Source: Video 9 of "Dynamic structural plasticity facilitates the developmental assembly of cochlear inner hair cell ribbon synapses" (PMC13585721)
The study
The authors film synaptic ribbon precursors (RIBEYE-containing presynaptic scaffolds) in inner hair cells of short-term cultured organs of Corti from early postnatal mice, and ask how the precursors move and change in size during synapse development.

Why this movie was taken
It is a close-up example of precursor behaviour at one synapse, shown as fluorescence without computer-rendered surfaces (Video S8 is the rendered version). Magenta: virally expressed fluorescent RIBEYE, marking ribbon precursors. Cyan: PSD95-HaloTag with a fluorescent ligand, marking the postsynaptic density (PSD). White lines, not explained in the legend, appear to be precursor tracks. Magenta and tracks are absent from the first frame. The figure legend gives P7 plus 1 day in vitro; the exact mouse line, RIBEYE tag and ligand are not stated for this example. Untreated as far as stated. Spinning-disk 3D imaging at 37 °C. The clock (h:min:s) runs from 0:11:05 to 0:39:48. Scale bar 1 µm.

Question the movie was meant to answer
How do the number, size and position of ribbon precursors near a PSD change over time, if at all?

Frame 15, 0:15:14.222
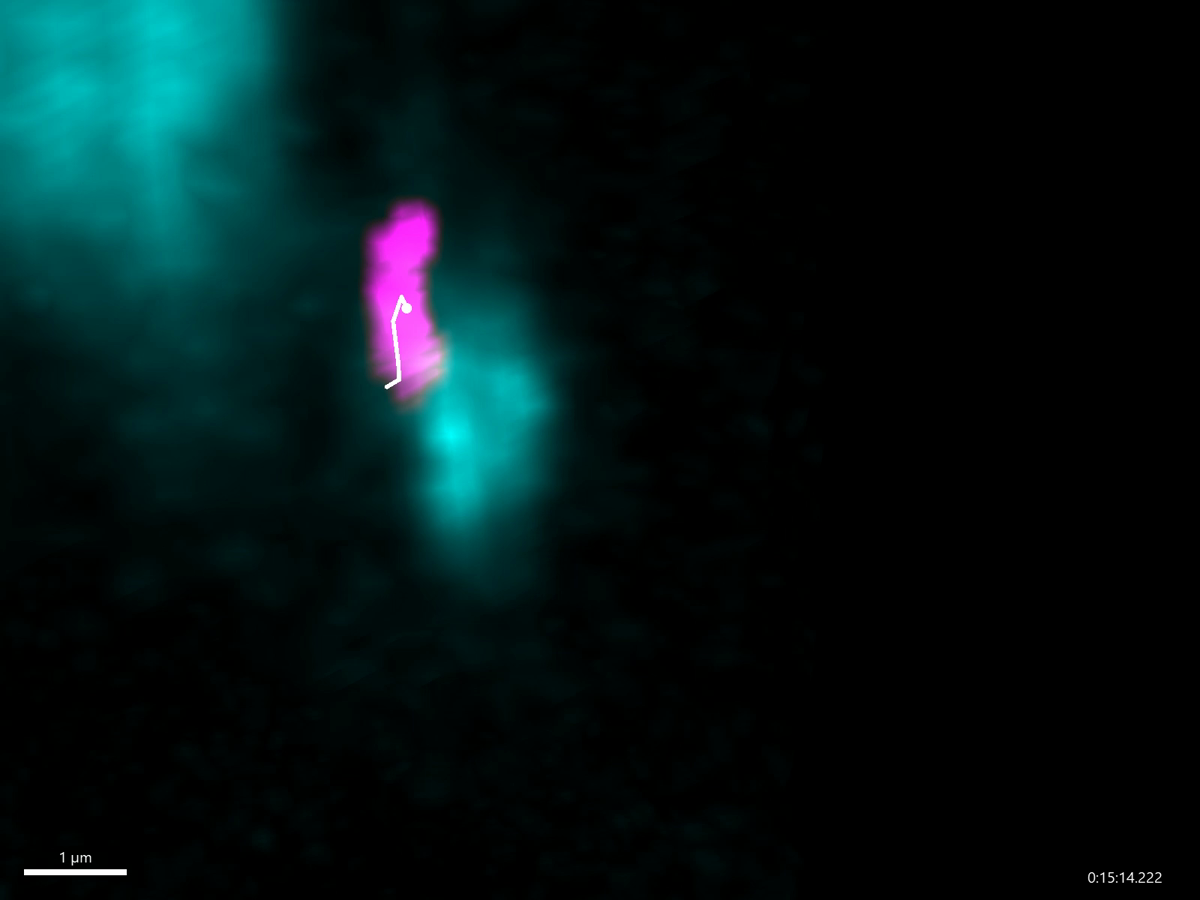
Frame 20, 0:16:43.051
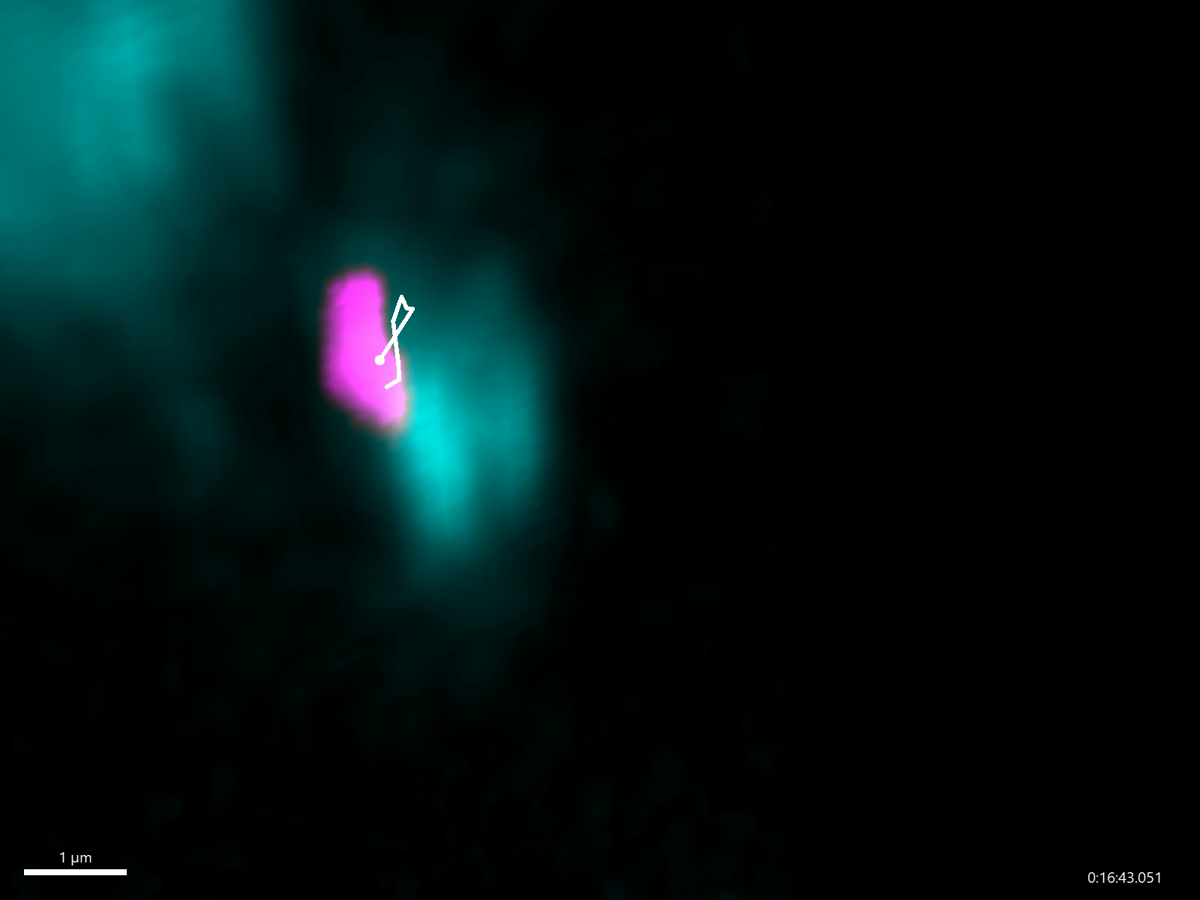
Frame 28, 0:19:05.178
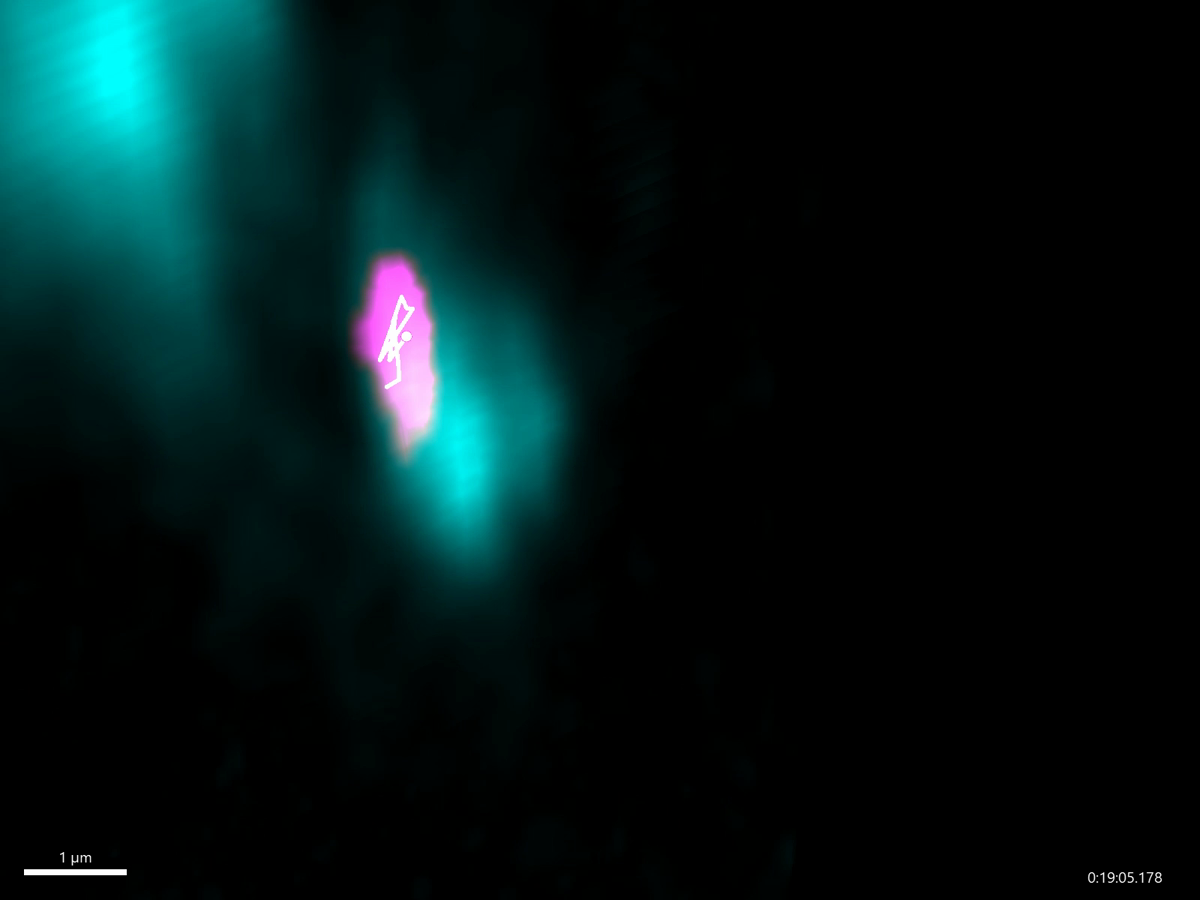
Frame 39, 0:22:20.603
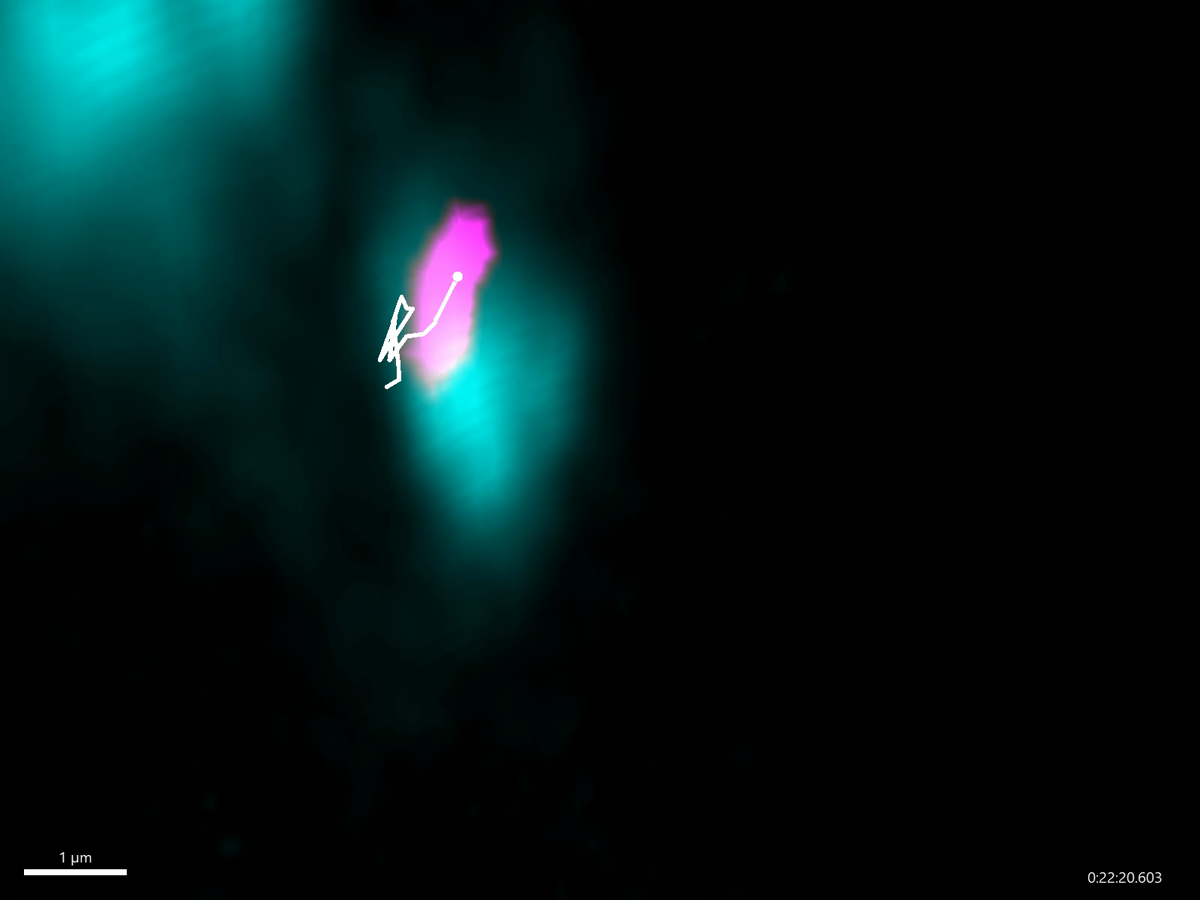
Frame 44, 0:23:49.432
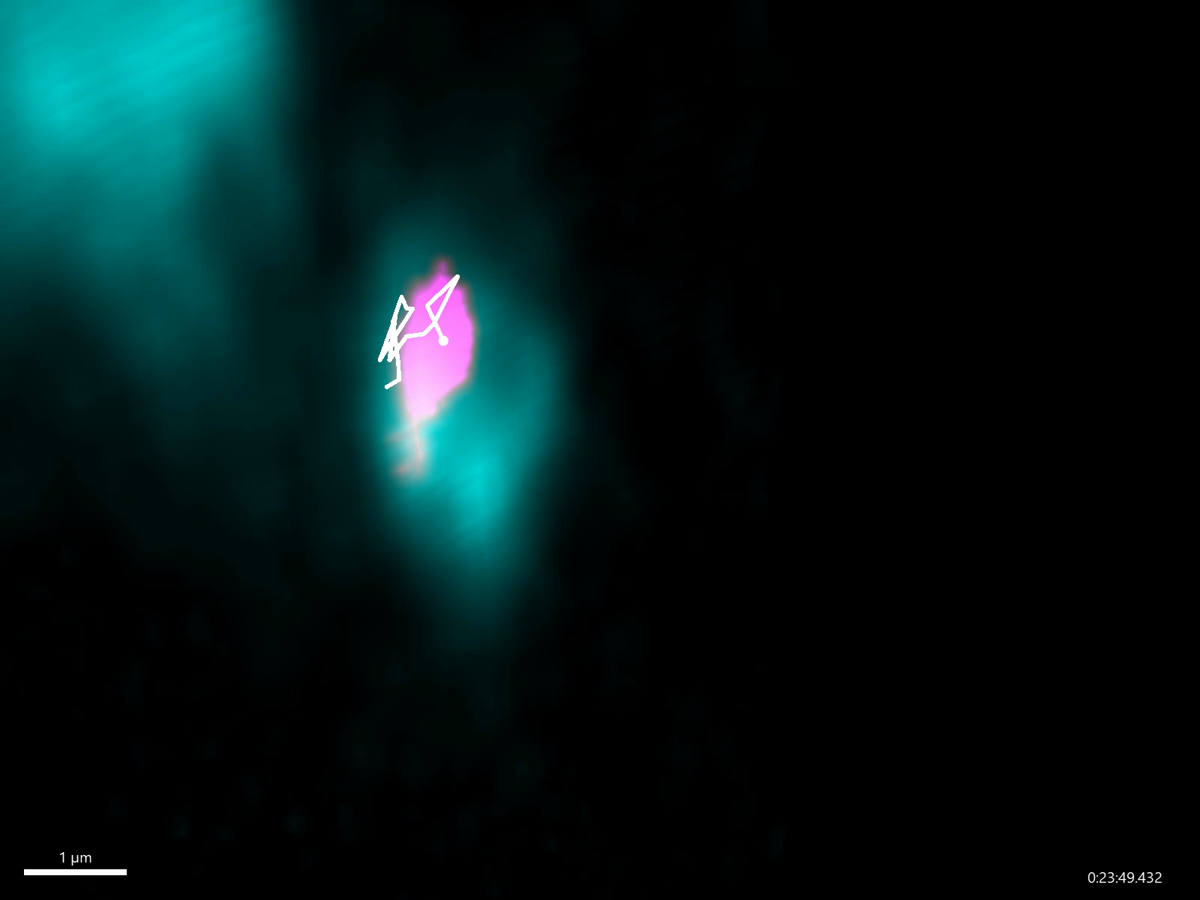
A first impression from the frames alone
A slow, persistent sideways migration of the main precursor around the PSD, hidden beneath the back-and-forth jostling. Seen: most steps along the contact reverse, but the tracked centre also shifts across the contact, mostly in one direction with a few setbacks (clearest at 35:04). The net shift is roughly 1.2 µm over about 28 min, or just under 1 nm/s. The body starts on one flank and ends over the opposite part of the PSD's end. The two PSD95 lobes lie at nearly the same sideways position at 11:05 and 38:02, so the shift is largely relative to the PSD. This direction lies across the axis along which the images appear stretched, so blur should affect it less than the lengthwise steps. The notes treat the movement as confined wandering. Inference: a slow bias, such as creep of an active-zone anchor, membrane or actin flow, or weakly biased microtubule contacts, may carry the precursor to a new site. Caveat: the neighbouring labelled mass shifts the same way by roughly half a micrometre or more, so local rotation or shear of the tissue could contribute.

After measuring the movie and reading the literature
Ribbon precursor's sideways shift looks like wandering
In the one event filmed, a piece of forming hair-cell synapse ended about a micrometre to one side after 28 minutes, but part of this is the whole contact moving and tilting, and the rest cannot be told from ordinary random wandering.

The tests this claim needs came out against it or cannot be run. A test for steady drift is not significant, 3D registration to several PSDs is impossible from a rendered projection, and there is one precursor with no drug treatment.

What is seen: in 1 of 1 event, the larger ribbon body ends 1.04 µm to the right of where it began (early against late averages), or 1.27 µm from first to last track dot. The first reader saw a real net shift.

Part of it is not the precursor's own. The PSD moves about 0.2 µm and the neighbouring labelled mass 0.5 µm the same way, body and PSD jitter together (r about 0.53), and the projected PSD tilts by 16-30 degrees. The body sits near the upper end of the PSD, so the tilt swings it rightward. Relative to the PSD centroid 0.8-0.9 µm remains; following the tilt too, 0.4-0.7 µm, depending on the outline threshold.

The remainder is not shown to be a persistent migration. Only 22 of 36 steps go right. Constant drift against a driftless random walk gives p=0.065 in the image and 0.18 relative to the PSD. Relative to the PSD the trace looks like two steps, but driftless walks look as step-like in 30% of simulations, and the break points move with threshold, so I do not claim hops either. A purely linear drift does not reproduce the relative trace. In fairness to the first reader, the raw trace has r=0.93 and prefers a line over two steps, and two of three tilt-corrected slopes remain at 0.26-0.39 nm/s.

Of two other movies, neither shows a similar body shift in the image. Yet the 'stable' example gives a 1.2 µm apparent shift relative to its PSD patch, because that patch remodels while the ribbon stays put. The PSD is therefore a moving ruler, and relative numbers deserve caution in both movies.

The size is ordinary. Fig. S1D plots displacement lengths of synaptic precursors with medians near 1.1-1.3 µm, and Fig. S7 shows a precursor and its PSD travelling together. The second drift correction uses the precursors themselves. Zebrafish ribbons wiggle with a net 0.59 µm displacement over 100 minutes. Fig. 3H, which shows this synapse, was not available to view; its legend mentions fission and volume only.

Conclusion: a real net displacement, best read as wandering on a moving, tilting contact. Anchor creep, flow, motors and relocation to a new site are untested. Nothing is claimed beyond this single synapse.

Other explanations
1. Discrete hops at one active zone (about 10%). For: two-step fit wins in all PSD-referenced versions; the late step (frames 84-87) falls in the fission episode. Against: random walks mimic it in 30% of runs, break points move with threshold, raw trace prefers a line.

2. Slow directed creep along the contact (about 10%). For: raw slope 0.69 nm/s, r=0.93; walk plus drift is allowed. Against: drift test not significant; pure linear drift fails to give the relative trace in 0 of 2000; no perturbation; one precursor.

3. Tissue drift, rotation or PSD remodelling alone (about 10%). For: neighbouring mass +0.52 µm, tilt 16-30 degrees, Video 7, and a second drift correction based on precursor tracks. Against: 0.38-0.70 µm remains in the rotating PSD frame.

Segmentation identity also contributes: bodies touch again at frame 82 and the late jump occurs then. Duplicate display frames cannot create drift; vertical elongation looks like axial blur and does not affect x.

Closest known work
PMC5547071 (passages opened), Graydon 2017, zebrafish hair cells: the nearest. It separates momentary wiggling from net drift and finds a mean net displacement of 0.59 ± 0.33 µm over 6000 s (n=45). Same: wiggling plus sub-micrometre net displacement. Differs: zebrafish, slower, no PSD reference in that tracking. What is left as new here is only one example with a PSD in view.

PMC13585721 (opened; Figs S1 and S7 viewed): typical displacement lengths and precursor-PSD co-movement in the same preparation.

PMC11042220 (passages opened), Voorn 2024: slow continuous, saltatory and confined precursor motion in the same cell type; no PSD frame.

PMC10998851 (passages opened): ribbon movement in mouse cochlea, without overall direction except in noise-exposed basal ribbons.

PMC12286606 (abstract only): directed precursor motion on microtubules in zebrafish.

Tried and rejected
1. That all the shift is shared drift: rejected, PSD moves 0.15-0.25 µm against 1.04 µm for the body.

2. My earlier reading of two real hops: withdrawn. It rested on a BIC that assumes independent errors; driftless walks match it in 30% of runs. The check does find true steps (90% of simulated two-step traces reach the observed gain).

3. Video 7 relative shift: chained registration gave 1.3 µm and an independent patch centroid gave 1.2 µm. By eye one PSD lobe keeps nearly its distance to the ribbon, so I read it as PSD remodelling, but it counts against using the PSD centroid as a ruler.

4. A check used the wrong scale for Video 5; a check replaces it.

Not possible here: 3D registration to several PSDs, more precursors, nocodazole or actin inhibitor.

